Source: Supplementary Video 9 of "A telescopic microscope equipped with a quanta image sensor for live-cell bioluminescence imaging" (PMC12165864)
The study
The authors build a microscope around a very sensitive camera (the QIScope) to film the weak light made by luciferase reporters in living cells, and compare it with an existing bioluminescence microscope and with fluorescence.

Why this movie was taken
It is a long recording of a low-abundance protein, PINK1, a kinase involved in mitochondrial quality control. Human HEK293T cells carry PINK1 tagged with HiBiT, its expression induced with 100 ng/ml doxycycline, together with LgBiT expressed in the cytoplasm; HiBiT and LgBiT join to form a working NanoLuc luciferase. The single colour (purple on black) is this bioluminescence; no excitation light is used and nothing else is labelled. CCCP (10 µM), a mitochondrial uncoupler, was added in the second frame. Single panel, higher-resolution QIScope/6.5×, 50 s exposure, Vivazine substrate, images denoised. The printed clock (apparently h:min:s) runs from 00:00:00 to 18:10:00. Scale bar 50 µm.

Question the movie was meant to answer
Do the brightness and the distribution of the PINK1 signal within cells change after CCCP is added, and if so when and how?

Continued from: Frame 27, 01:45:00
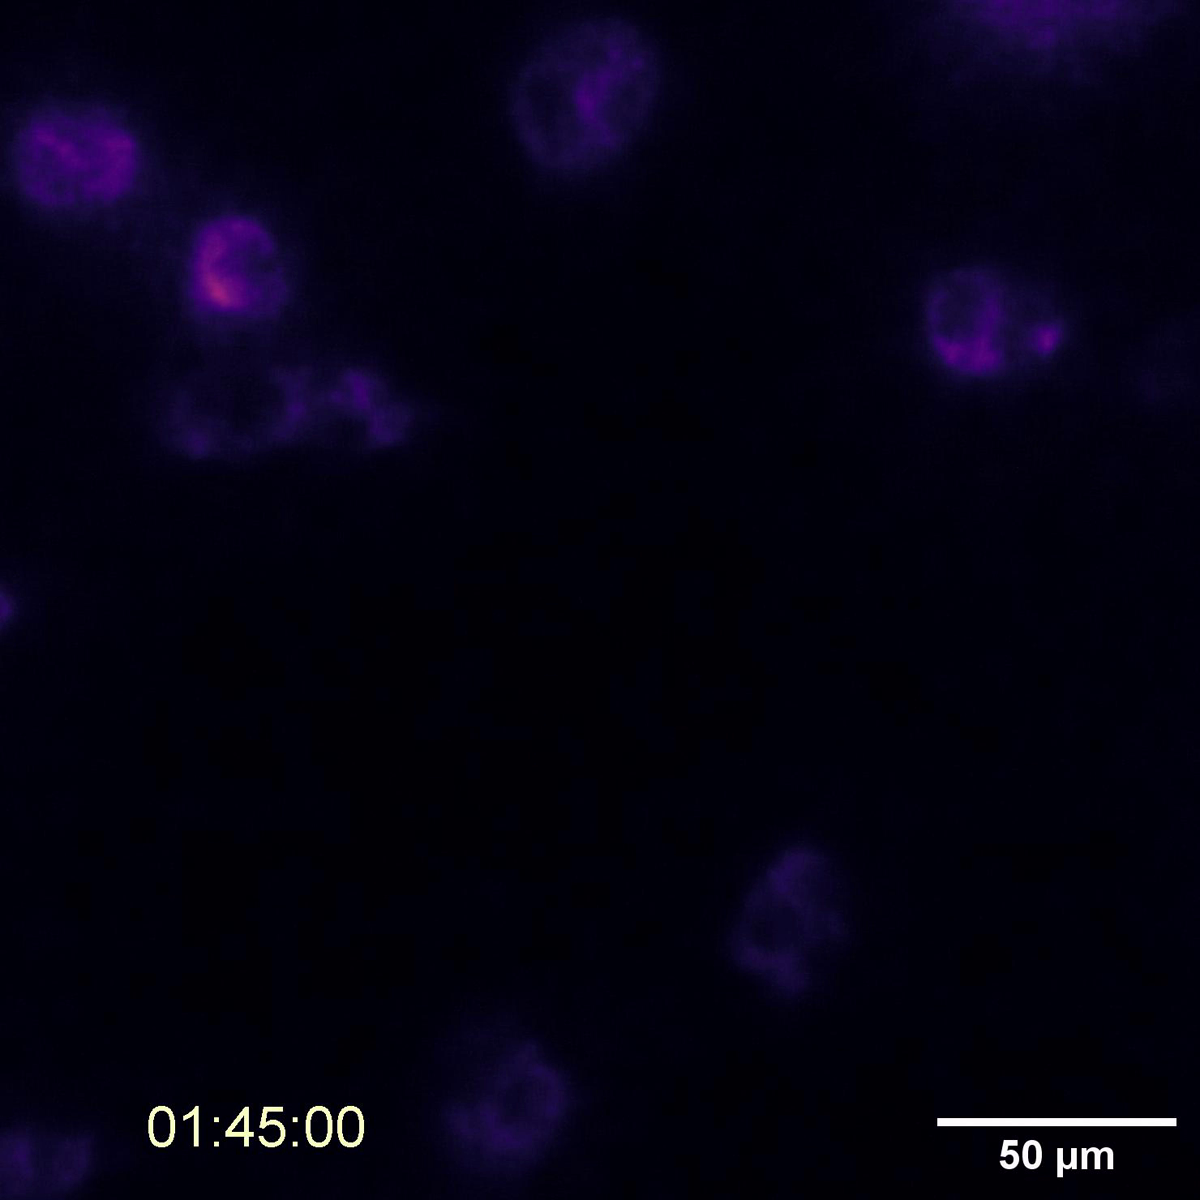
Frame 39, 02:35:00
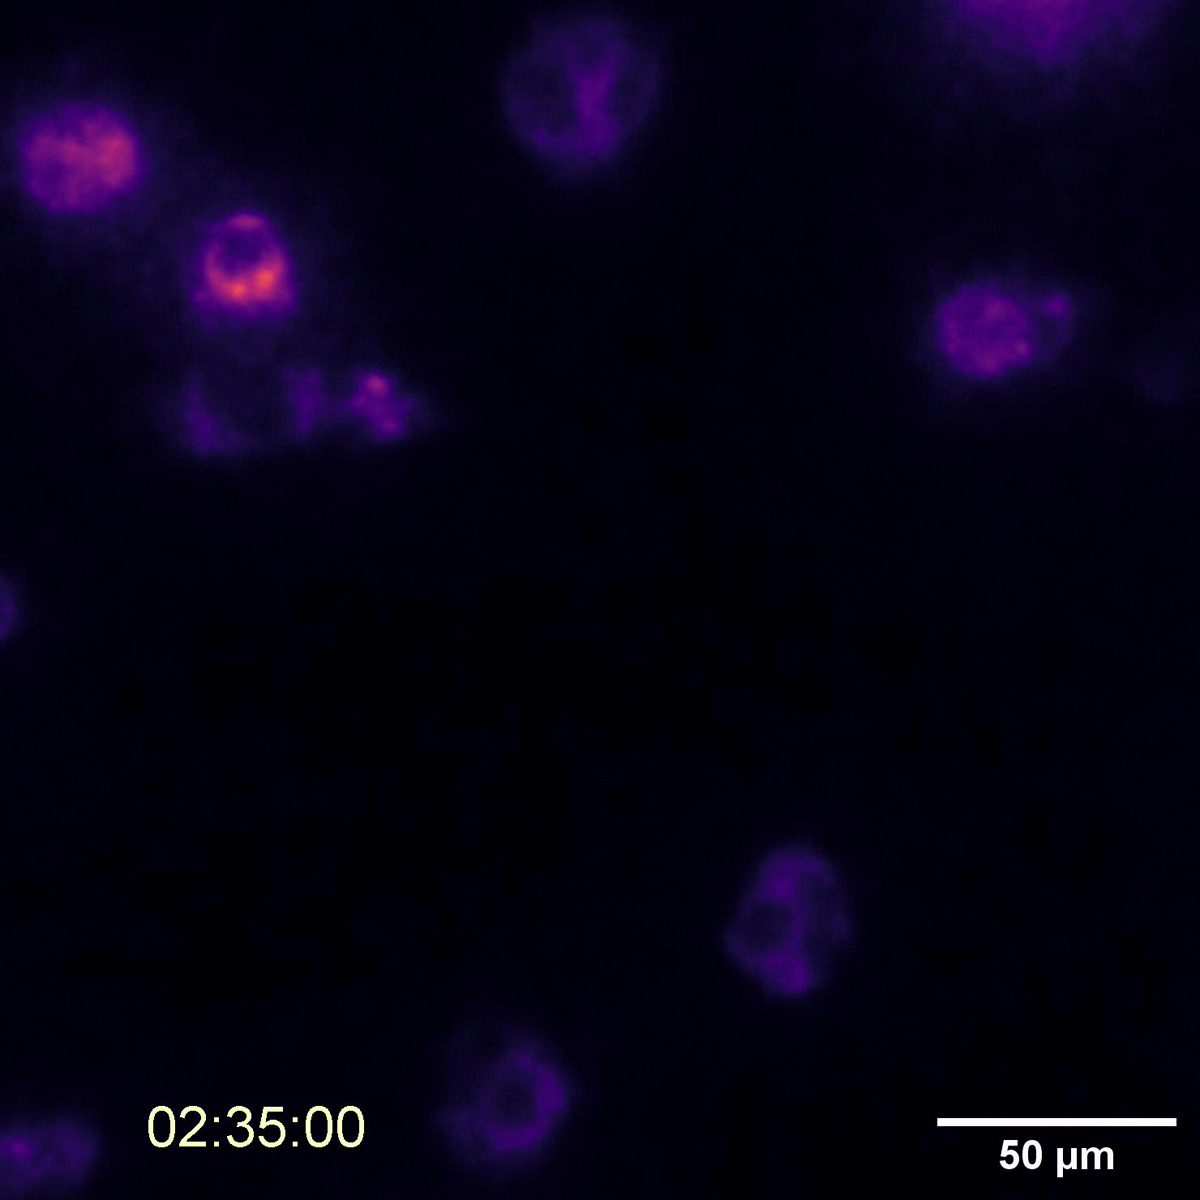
The cells keep accumulating PINK1 without an obvious plateau, so synthesis still outpaces loss two and a half hours after uncoupling. The rounded cell and its upper neighbour remain brightest, but the lower cells now gain clearly too, so the response looks general and differs mainly in rate.

PINK1 also becomes more concentrated in places. In the rounded cell, the crescent swings around the dark nuclear area by about 02:05, then brightens there and breaks into compact spots by 02:35, with a thin cap on the opposite side. The spread cell's clump at one end strengthens while its nuclear area stays dark. This supports PINK1 loading onto clustered, depolarised mitochondria; the swing probably reflects the cell or its organelles turning.

The touching pair behaves differently: its larger cell loses the lower-edge patch and dark centre and becomes evenly grainy. Rounding, with cytoplasm now lying over the nucleus, could explain this, so that patch was not a stable accumulation site.

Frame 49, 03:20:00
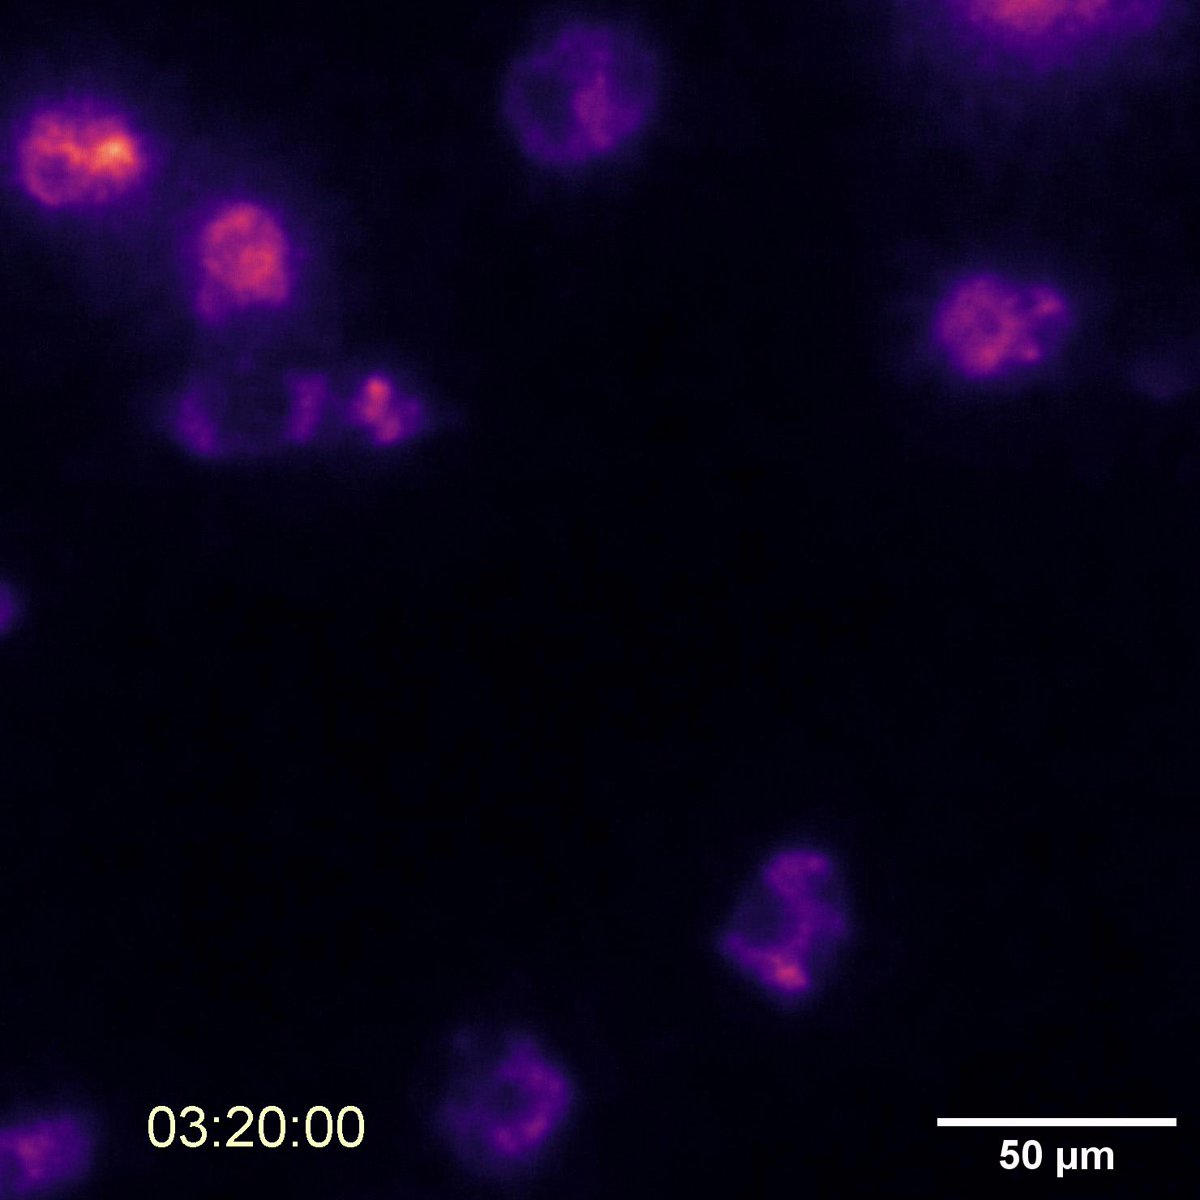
The cells go on accumulating PINK1 more than three hours after uncoupling, with no general plateau, so blocked cleavage is probably still letting new protein build up. Gains are clear in the rounded cell's upper neighbour, the touching pair, the lower cells and an out-of-focus mass at the field edge beyond the pair, and smaller, about a quarter, in the top cell. The rounded cell alone barely gains.

PINK1 also becomes more localised in several cells. In the upper neighbour, a dark, nucleus-sized area emerges as signal builds steadily into a bright mass beside it, as expected for depolarised mitochondria gathering at one side of the nucleus. The lower elongated cell develops a compact spot at its lower end, mostly after 03:10, and the spread cell's end clump strengthens.

The rounded cell does the reverse: its crescent fades and the dark nuclear area fills between about 02:50 and 02:55, then stays filled. Because its total light holds while the crescent fades, the mitochondria probably turned to lie over the nucleus, rather than PINK1 entering it or being lost. A crescent therefore depends partly on viewing angle, and its loss is not evidence of mitophagy.

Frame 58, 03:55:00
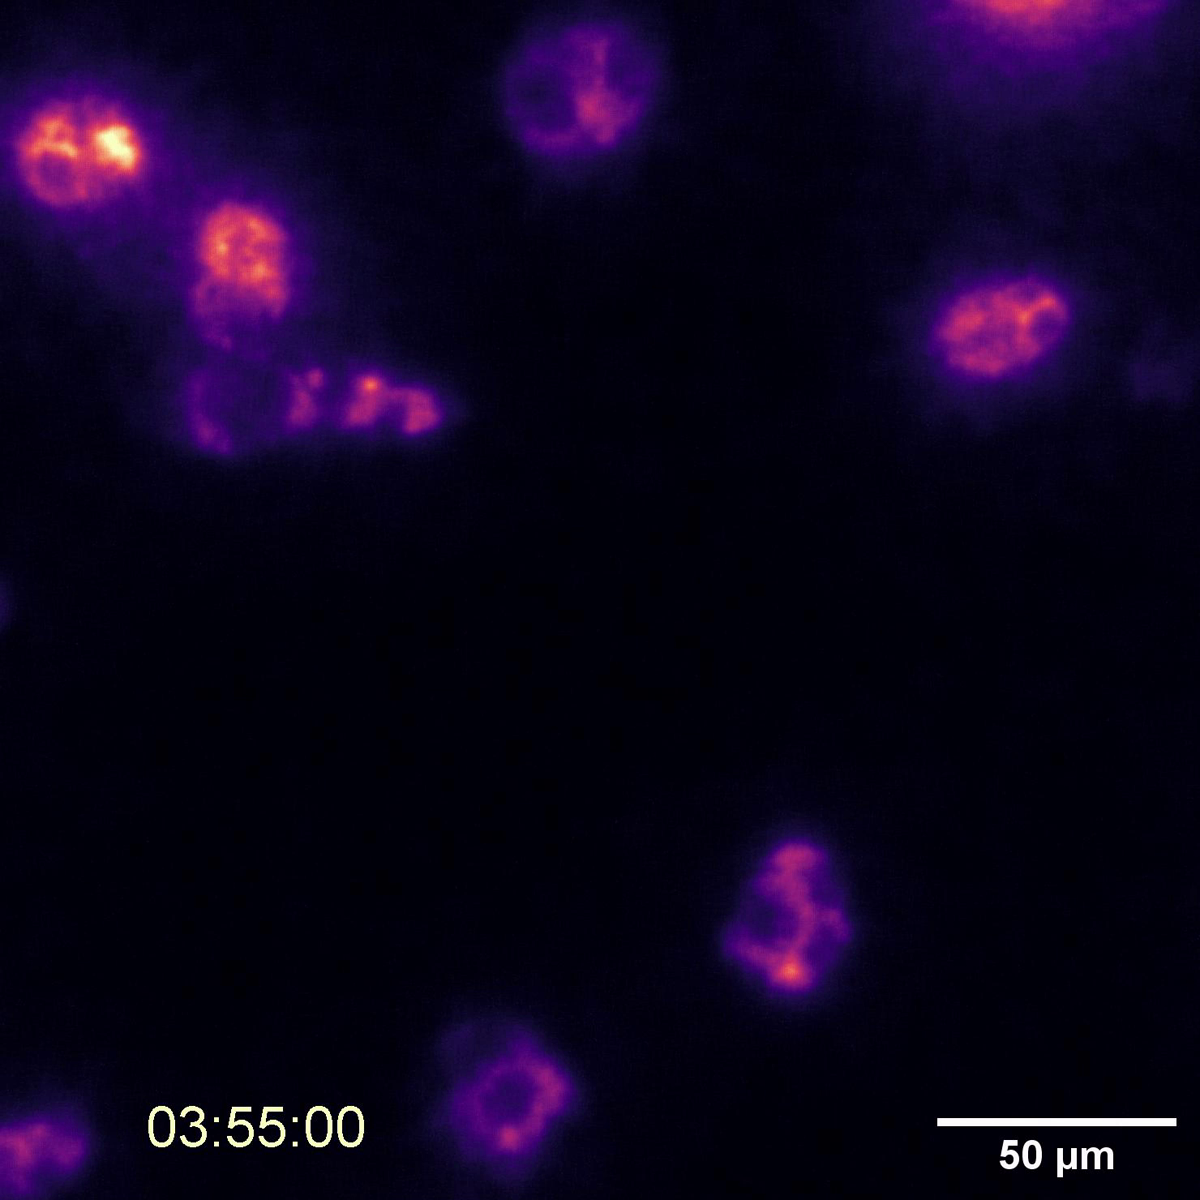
The cells are still stabilising PINK1 nearly four hours after uncoupling, and its growing share in compact, non-nuclear bodies strengthens the case for loading onto depolarised mitochondria. The rounded cell's upper neighbour shows this best: its mass brightens most from about 03:35 to 03:45, then stands apart from the signal ringing the nuclear area. Thicker cytoplasm alone would not readily make so sharp a body. The top cell, which lagged earlier, now gains a distinct patch beside its nuclear area.

These bodies also rearrange. The spread cell's end clump draws out toward the tip and separates into two by about 03:45, probably as clustered mitochondria are pulled apart while the cell changes shape. The lower elongated cell gains bright strands between several dark areas, not all of which need be nuclei; some may be vacuoles. The touching pair merges into one mottled oval outline, perhaps through tighter contact or overlap; fusion is not shown. Mitophagy remains untested, because no lysosome or mitochondrial marker is present.

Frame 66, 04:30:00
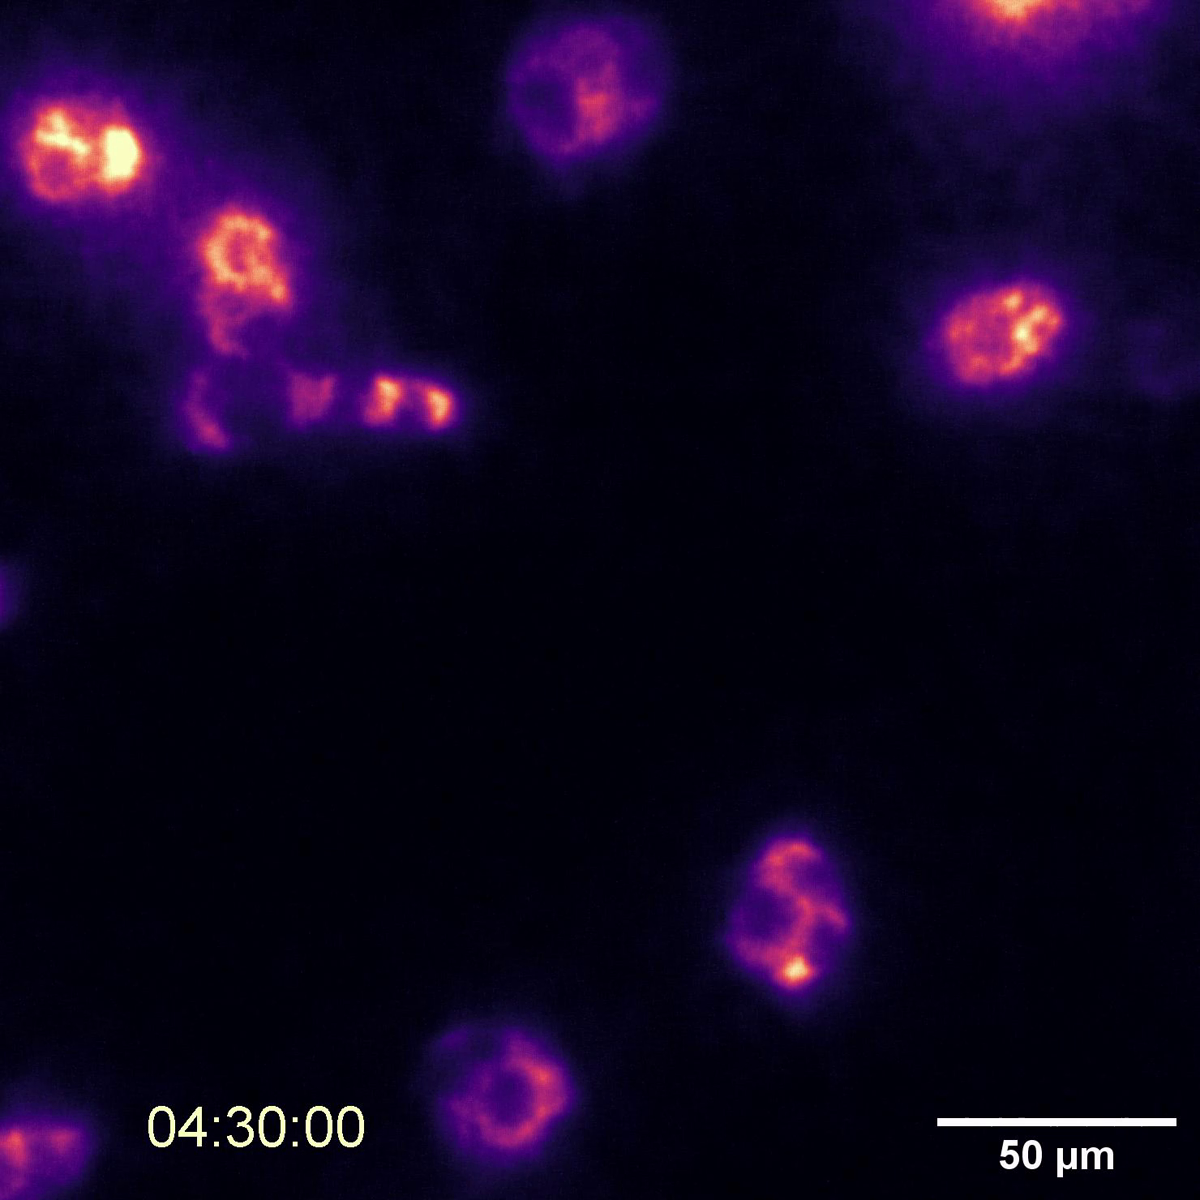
The cells are still accumulating PINK1 four and a half hours after uncoupling, and the gain goes largely into bodies that already existed, as expected if newly made PINK1 keeps loading onto the same clustered, depolarised mitochondria. The spread cell shows this selectivity: its two tip bodies stay separate and brighten steadily, while the clump nearer its nucleus hardly gains and the nuclear area stays dark. The lower elongated cell's end spot intensifies mainly after 04:15. The rounded cell's upper neighbour enlarges its bright mass, although the display is now saturated there and hides any further rise. The top cell stays dimmer but gains about a quarter, much like the lower elongated cell's neighbour.

The rounded cell regains a ring around a dark centre by 04:30, after being filled since about 02:55. This supports the view that its signal lay over a dark compartment rather than entering it, though the gap now looks small for a whole nucleus. Below this ring, a faint arc seen by about 03:55 strengthens into a hook around a second, larger dark area facing the spread cell. The nucleus may lie there, with the upper ring surrounding something smaller. The touching pair develops compact bright grains at one end around 04:25, so PINK1 is clustering there again.

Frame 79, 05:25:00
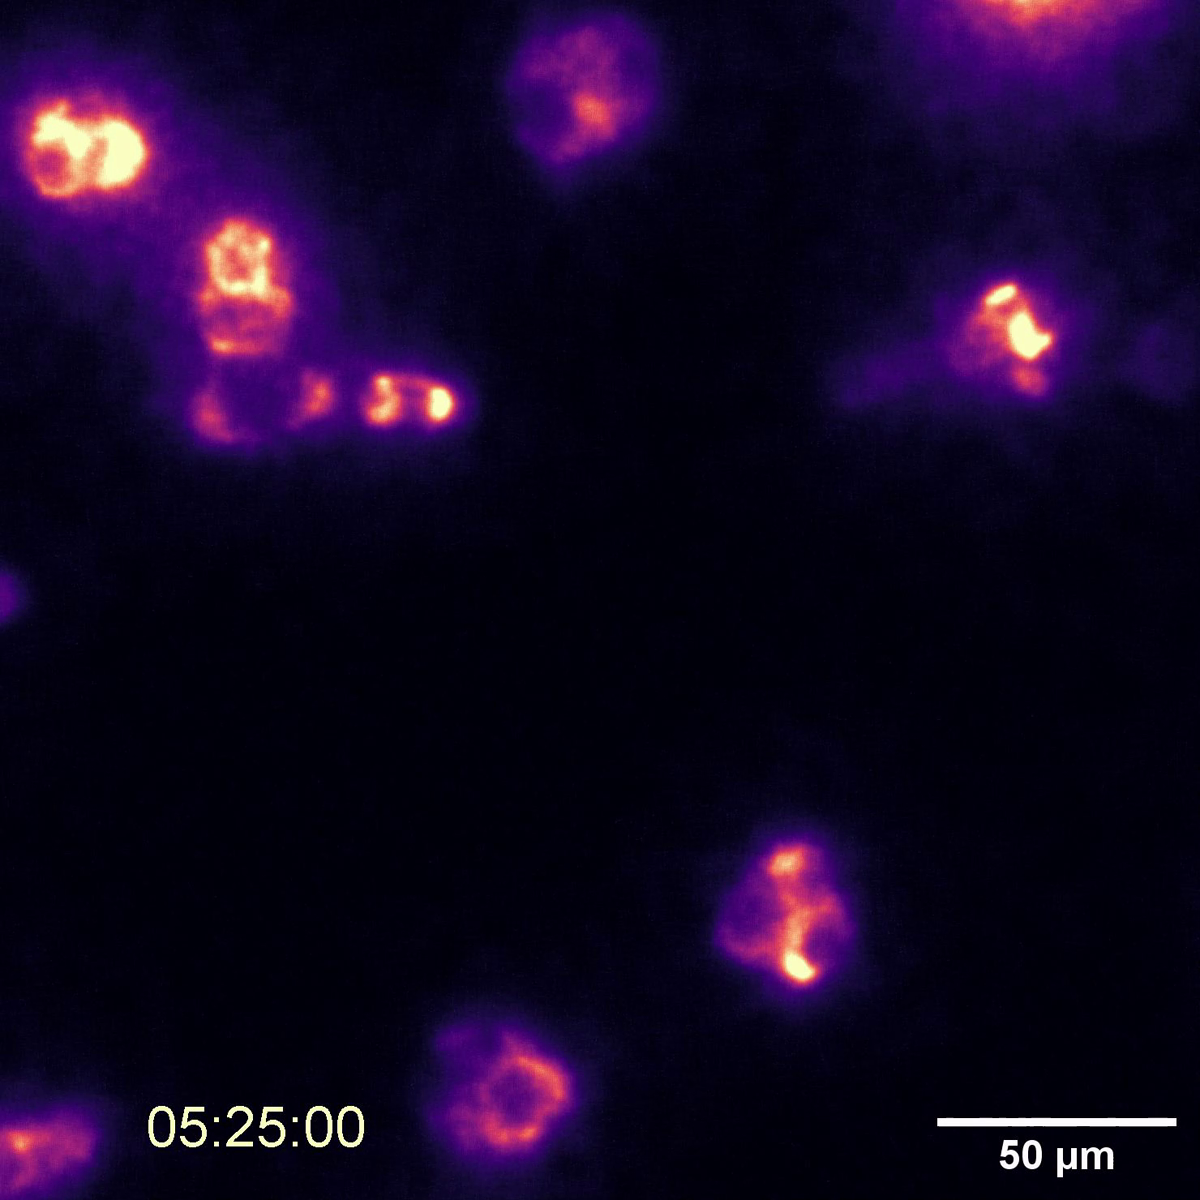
The touching pair now packs PINK1 into fewer, larger bodies, probably because depolarised mitochondria are being gathered together. Its grains coalesce into one bright mass between about 04:35 and 05:00, and a second body stands out by 05:15. By 05:25 the surrounding cytoplasm has dimmed, so redistribution probably contributes alongside new synthesis; rounding or reorientation could help too.

The pair also throws out lobes that last only about 5 to 15 minutes and change direction each time: one at 04:35, two at 05:00, others at 05:05 and 05:20, then a long faint one at 05:25. Several end in rounded knobs. This looks more like blebbing, where the membrane bulges off a contracting cortex, than like steady process growth. Stress is a likely trigger in an uncoupled cell, though blebs do not by themselves show that it is dying. The lobes carry signal but few bright bodies.

Elsewhere, PINK1 accumulation continues unevenly. The rounded cell's upper neighbour enlarges its saturated mass, the rounded cell's lower part fills in, and the lower elongated cell's end spot extends. The spread cell's clump nearest the nucleus, which hardly gained earlier, now brightens, so loading is not confined to its tip. The top cell gains least in this interval.

